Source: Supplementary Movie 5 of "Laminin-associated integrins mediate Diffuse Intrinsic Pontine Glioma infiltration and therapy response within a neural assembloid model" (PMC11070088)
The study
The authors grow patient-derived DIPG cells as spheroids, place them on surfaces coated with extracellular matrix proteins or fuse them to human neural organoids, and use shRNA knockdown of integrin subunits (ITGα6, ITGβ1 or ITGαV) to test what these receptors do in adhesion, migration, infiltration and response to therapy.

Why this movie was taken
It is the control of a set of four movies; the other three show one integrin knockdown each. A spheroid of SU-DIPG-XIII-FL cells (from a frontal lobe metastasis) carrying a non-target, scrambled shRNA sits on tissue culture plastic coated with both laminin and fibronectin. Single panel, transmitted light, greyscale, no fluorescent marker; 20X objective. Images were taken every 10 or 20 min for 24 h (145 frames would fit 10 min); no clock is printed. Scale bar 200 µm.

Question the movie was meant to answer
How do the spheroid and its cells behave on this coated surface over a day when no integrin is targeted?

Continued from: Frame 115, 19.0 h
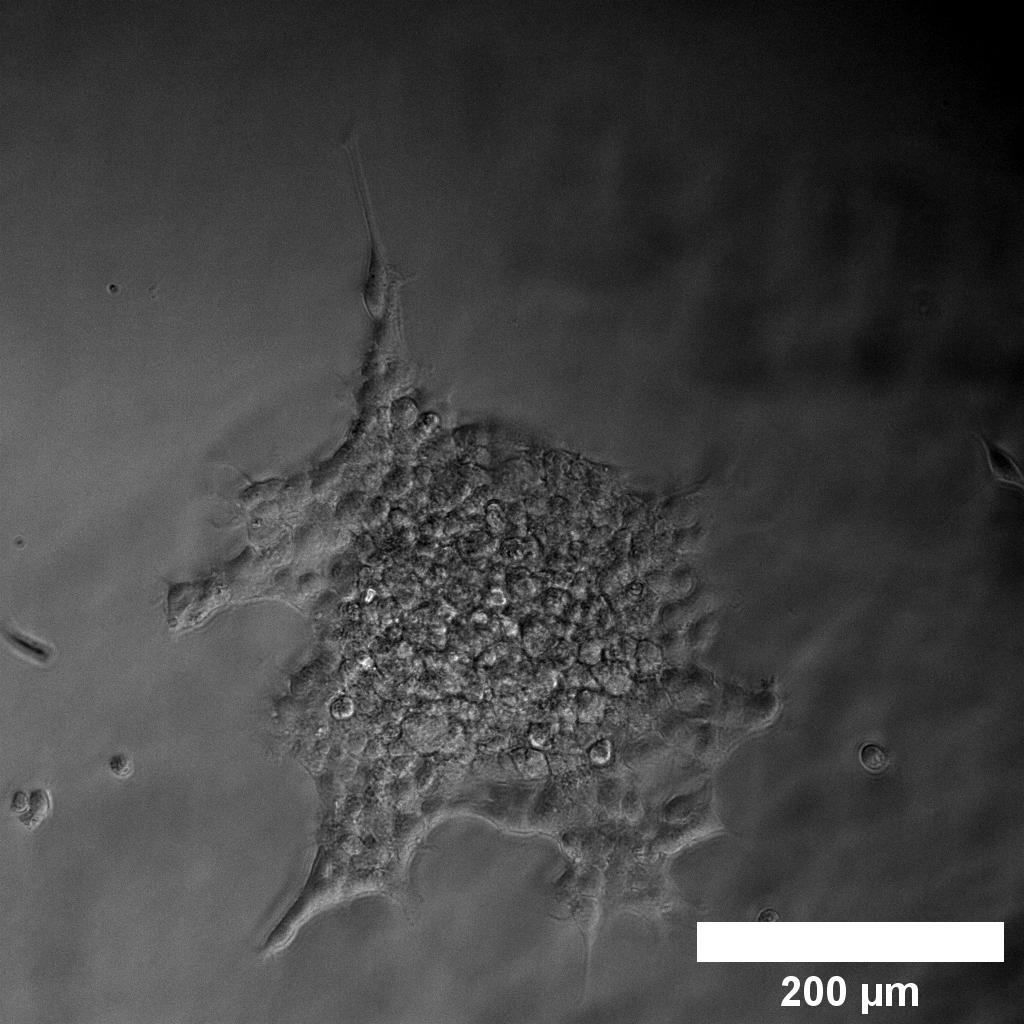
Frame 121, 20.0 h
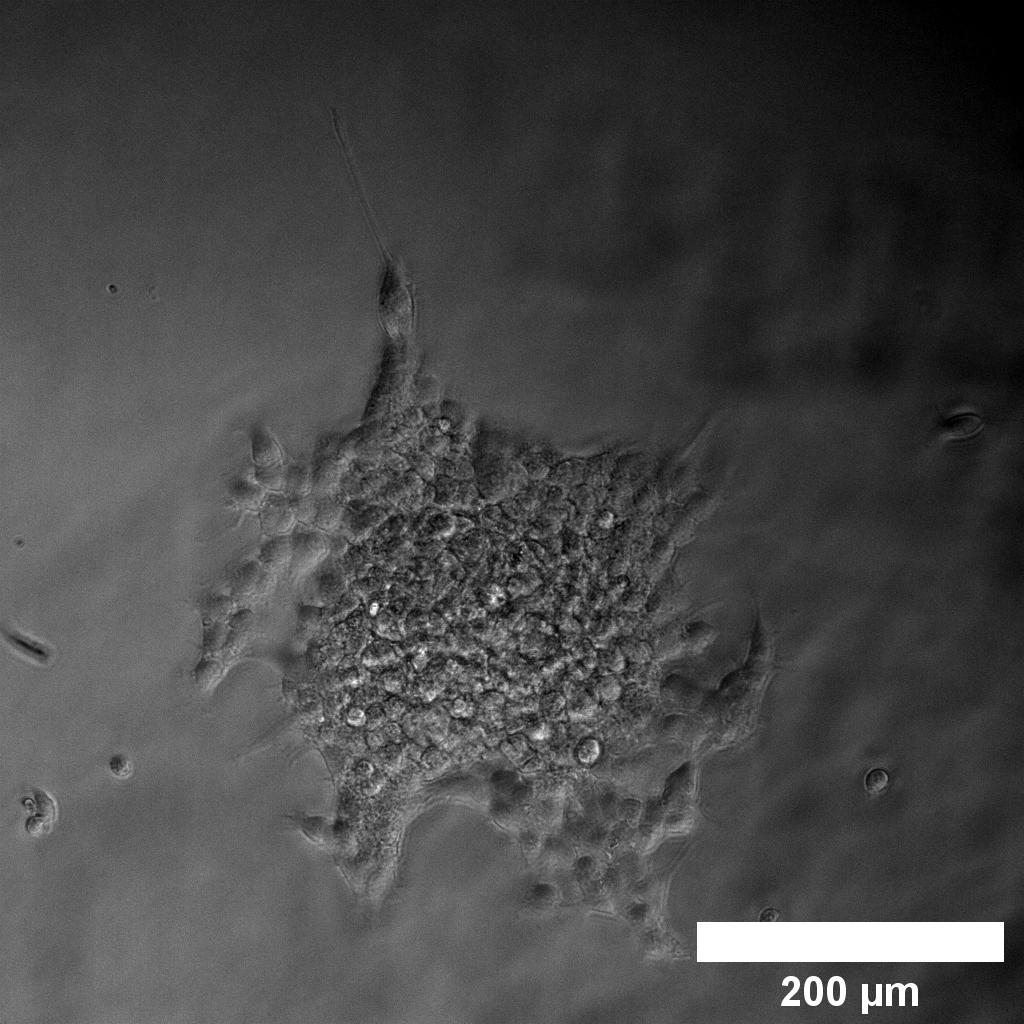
The glioma cells keep exchanging anchors around the rim, and losing one no longer disturbs the rest. The lower-left point still holds at 19.2 h, then recoils about 50 µm to a blunt lobe by 19.3 h, the speed expected when a grip fails under actomyosin tension. The arch beside it survives, so adhesions nearer its base probably carry that load; the lobe soon puts out a small process and a new point.

At the apex, process and soma move oppositely: the process lengthens about 20–25 µm while the soma slips slightly back on a slimmer neck. The front still grips, but the rear has not released.

On the left, a thin process grows until about 19.5 h and is withdrawn by 20.0 h, while the lobe's lower tip turns downward and its cells separate visibly. The retracted chain follower's lobe re-extends upward, so its return was not lasting loss of motility. The skirt also loosens into distinct cells.

The distant cell leaves view, and an unattached oval cell appears there by 20.0 h, possibly the same one.

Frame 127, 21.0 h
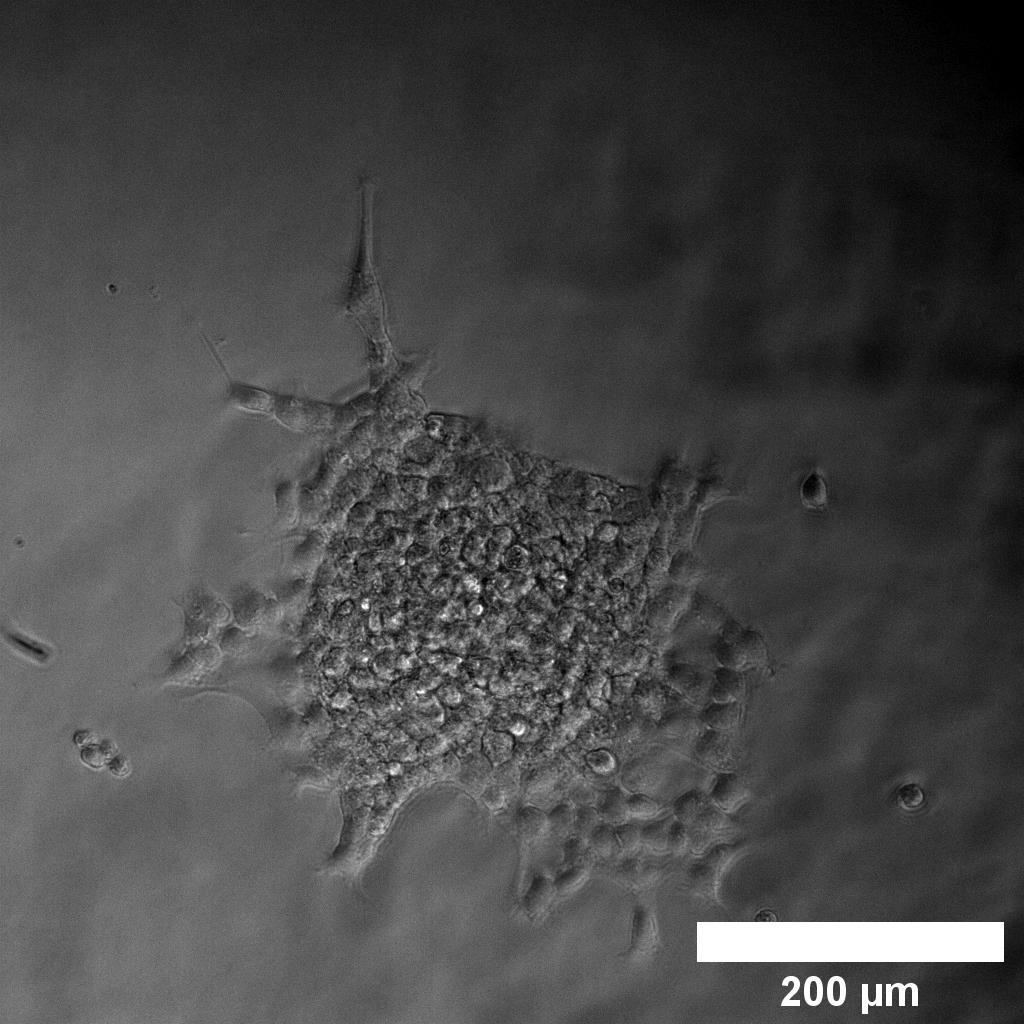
The apex glioma cell survives a partial loss of grip and resumes process-then-body movement. Its tip recoils about 40 µm by 20.2 h, then largely holds; the soma first slips back, then advances roughly 35 µm from 20.7 to 21.0 h on a thinning neck. The front probably found firmer adhesion nearer home, letting myosin haul the body toward it.

On the upper left, a lobe cell extends a thin process by 20.5 h and swings outward, followed by others, to form a file about 90 µm long. The lower lobe remains a separate arm.

The margin between apex and upper-right corner straightens, suggesting tension, while a corner process rises by 20.7 h and collapses by 21.0 h. The skirt spreads into distinct cells, and a spindle now hangs from it by at most a thin link.

The unattached oval cell travels about 100 µm back toward the spheroid, becoming a teardrop. Its shape changes and stepwise movement favour crawling, though the speed is high, so separation does not commit a cell to moving outward.

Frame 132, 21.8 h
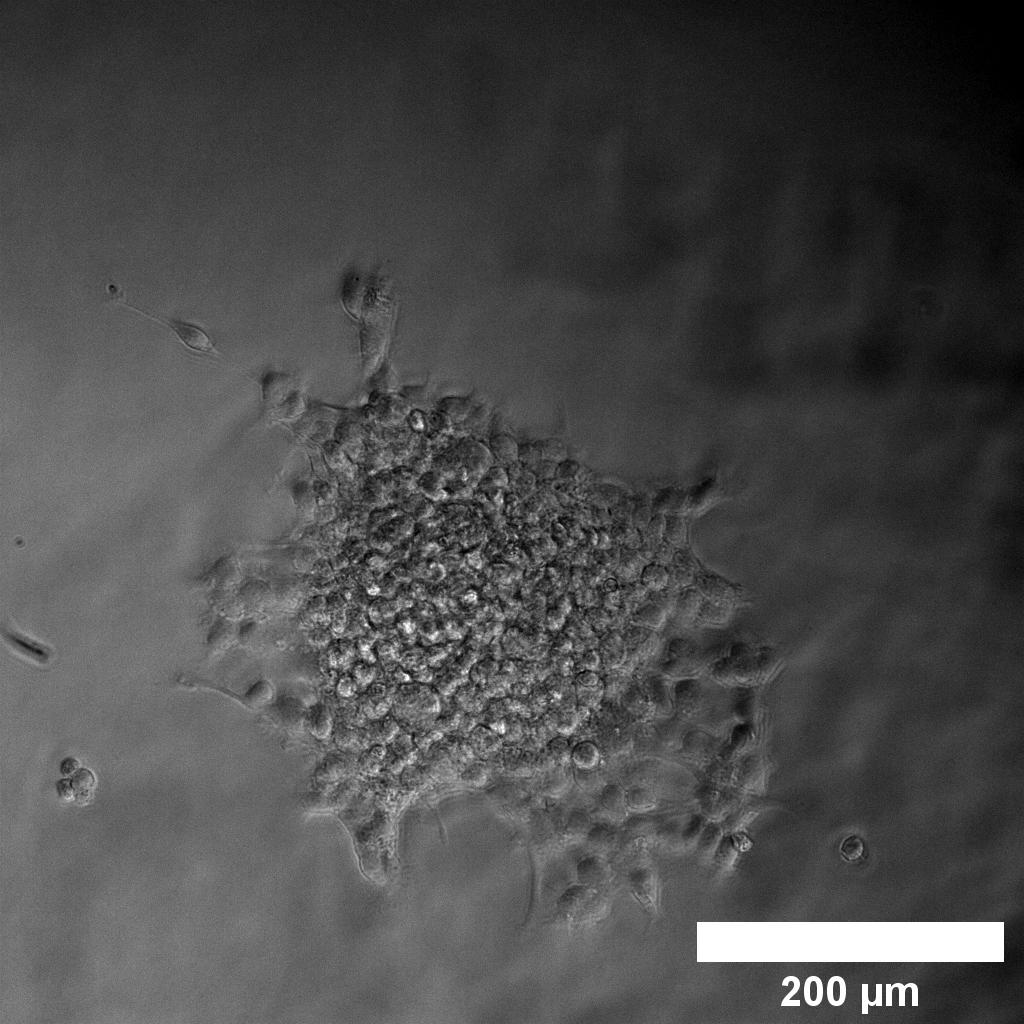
The glioma cells trade one long anchor for another: the apex cell loses its front grip while the upper-left leader draws out of its file. The apex tip holds through 21.2 h, then recoils about 40 µm by 21.3 h and further by 21.5 h, and the cell ends as a lumpy, rounded head on its stalk. The straight margin beside it then becomes scalloped by bulging cells, as expected if that anchor had kept it taut.

The upper-left leader narrows to a spindle by 21.5 h, then moves about 35 µm outward behind a long, thin process. Its follower stays behind and rounds up, leaving a gap of roughly 30 µm that a faint line still seems to cross, so the leader has lost its broad junction but is probably tethered.

Return continues elsewhere. The teardrop cell covers nearly 60 µm to the right rim by 21.3 h and appears to join it by 21.5 h, while the spindle below the skirt is drawn back at the same time. The lower-left point swings sideways abruptly after 21.7 h, suggesting its outer adhesion slipped.

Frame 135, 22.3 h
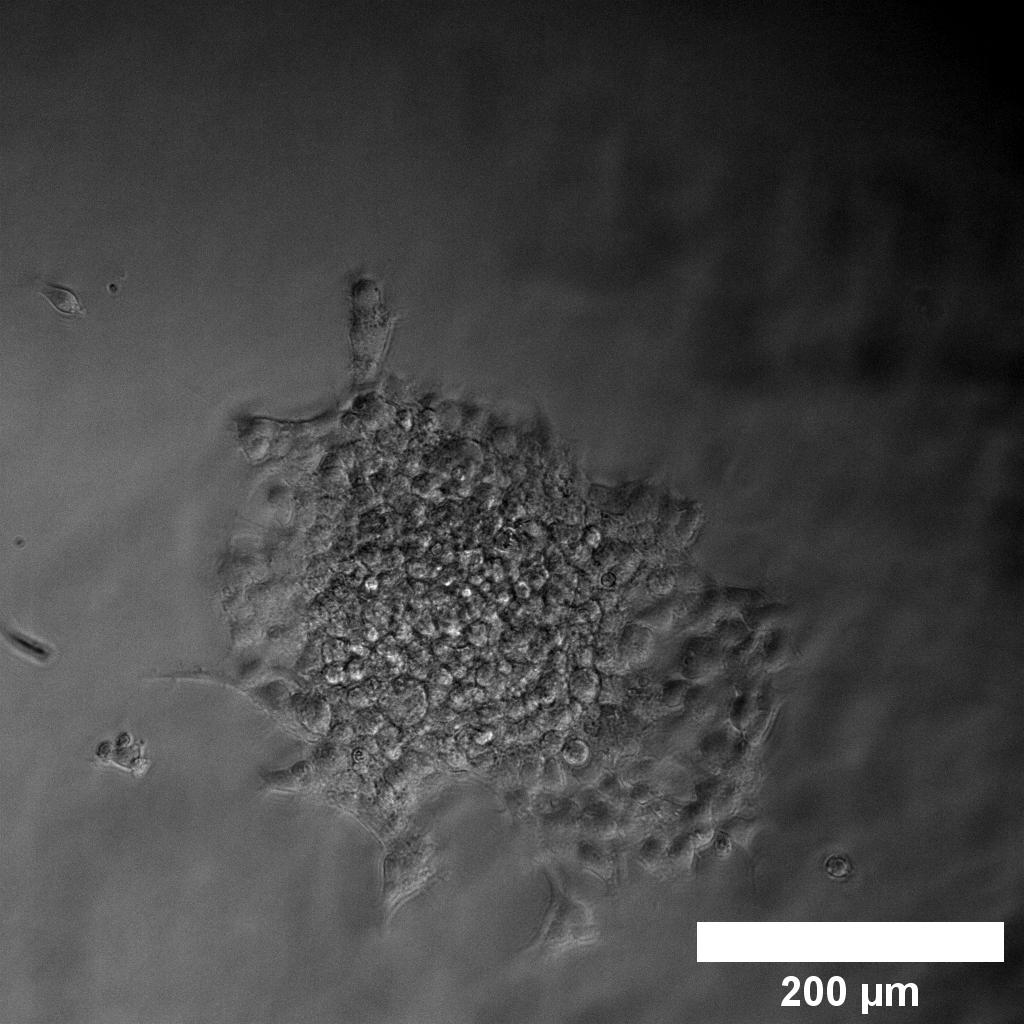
The upper-left leader makes one of the longest excursions from the spheroid, but its follower still points a thread at it. Its soma swings outward by 22.0 h, still behind a long process, then runs about 50 µm by 22.2 h and a further 30 µm or so by 22.3 h as a compact spindle, some 130 µm from the nearest spheroid cell. The process shortens as the soma catches up, consistent with myosin pulling the body to a gripped front. From 22.2 h a fine thread projects from the follower toward the departing cell; I cannot trace it across the whole gap, so complete release is not shown. The follower itself flattens at a corner, with a taut edge back to the apex base.

Elsewhere the glioma cells spread collectively. Left-side cells fill the bay between follower and lobe, while gaps in the right-hand skirt close into a more continuous cell layer, probably through new adhesions and cell contacts.

Anchors still turn over: the upper-right corner loses its thin process by 22.3 h, while the lower-left point fans outward about 25 µm on a narrow neck. Below the skirt, a fan-shaped cell or small group moves outward, held by at most a thin strand.

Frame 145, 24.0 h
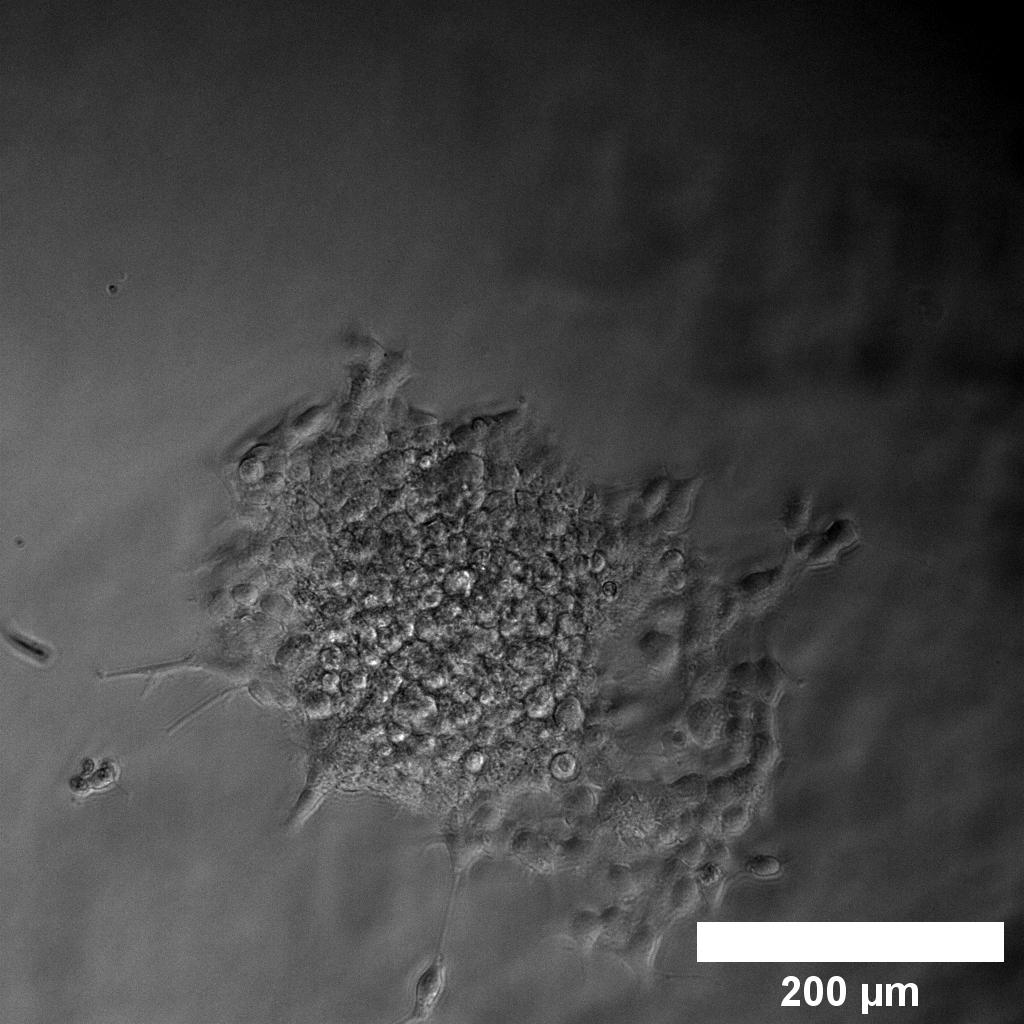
The control spheroid ends the day still tethering or recovering most of the glioma cells it sends out, while spreading as a sheet. The upper-left cell moves on to the edge of the field by 22.5 h, but a fine straight thread then spans the roughly 140 µm gap to its former follower. It comes back along that line from 22.7 h, the file stretches toward it, they meet by about 23.5 h, and it is absorbed by 24.0 h. It was therefore probably never free: the thread could carry contractile pull or guide it home. A rounded outside cell likewise reaches the right skirt, elongated. By contrast, a rounded cluster about 100 µm off the left side, probably the cell that left the lower-left rim hours ago with drifted-in partners, is still apart.

The lower-left soma advances about 75 µm, fastest between 23.2 and 23.5 h, leaving a long taut thread to the rim: front grip with an unreleased rear. A right-hand file extends roughly 60–70 µm, somas strung behind its leader, and a left process lengthens about 35 µm, then holds. The apex stalk shortens, probably losing grip.

The skirt joins the fan-shaped group below. A dense core about 200 µm wide survives inside a spread of about 400 µm, so cell-cell cohesion persists alongside adhesion. The integrins responsible cannot be identified here; that needs the knockdown movies.

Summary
The glioma cells move by balancing attachment to one another, adhesion to laminin and fibronectin, and internal contractility. Integrins, actin and myosin probably supply the grip, protrusion and pull, but none is labelled. At 0 h the spheroid is compact, about 160 µm across, with a few rim processes. By 3.8 h anchors draw it into a polygon, and until about 7 h most processes extend and collapse, while cell bodies go out as far as 130 µm and return. By 10.2 h longer-held anchors stretch it to about 315 µm between concave margins. A lower-left cell parts from the rim at 10.8 h, trails a fine thread until about 12 h, and probably stays apart to the end. From 12.8 h multicellular strands form, and cell bodies often follow processes that extend first. A chain splits around 18 h, with its front cells travelling to the field edge while a follower returns. From 20 to 24 h several outlying cells rejoin, notably an upper-left cell that goes out on a thread by 22.5 h and is absorbed by 24 h. A loose cell sheet now surrounds a dense core about 200 µm wide, spanning about 400 µm, and the footprint has roughly tripled.

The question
The movie answers the descriptive question clearly for this spheroid. With no integrin targeted, the glioma cells adhere within the first hour, spread substantially and send out cells singly and in files, yet retain a cohesive core. The 0 h and 24 h frames show the spreading. The 10.2 h frame shows anchors and tension, 14.8 h shows strands, and 22.5 h shows a distant cell still joined by a thread. Lasting escape is only partly answered: the lower-left cell, the chain leaders at 18.7–19.0 h and the rounded cell beside the chain are candidates, but identities blur at the field edge and threads can be too fine to see. One spheroid cannot give variability. Which integrin acts, and whether laminin or fibronectin matters more, is not answered without the knockdown movies and single coatings.

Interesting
Departing cells often come back, and most do so along a thin thread that is visible beforehand (4.8, 5.7, 11.2, 14.3, 15.8–16.2 and 22.5–23.2 h). I am confident of the threads, less sure whether they pull the cell or only guide it. They could be retraction fibres, or resemble tumour microtubes, which in other gliomas average 1.7 µm wide, can exceed 500 µm and contain actin and myosin IIa (PMC9277150). The oval cell that returns between 20.0 and 21.5 h shows no link, so attraction or chance re-contact remain possible. Membrane and myosin labelling, and cutting threads with a laser, would test pulling; tracking unlinked cells against a random-walk model would test attraction.

Cells often extend a process before the soma follows (5.2, 13.2 and 20.7–21.0 h), and several outgrowths recoil within ten minutes after apparent loss of grip (4.7, 19.3 and 21.3 h). This resembles the two-step migration of neurons, where leading-process extension is followed by myosin-driven movement of the soma (PMC11790904). I am fairly confident of the sequence, less so of the mechanism. Imaging myosin and paxillin and inhibiting myosin would test it.

Spreading becomes lopsided: by 24 h a broad, loose sheet lies on the right while the left margin stays closer to the core. Local coating differences, chance early anchors or a subgroup of weakly cohesive cells could cause this. The asymmetry is clear, but one spheroid cannot separate these causes. Replicates on imaged, uniform coatings, with cadherin staining and mosaic labelling, could.

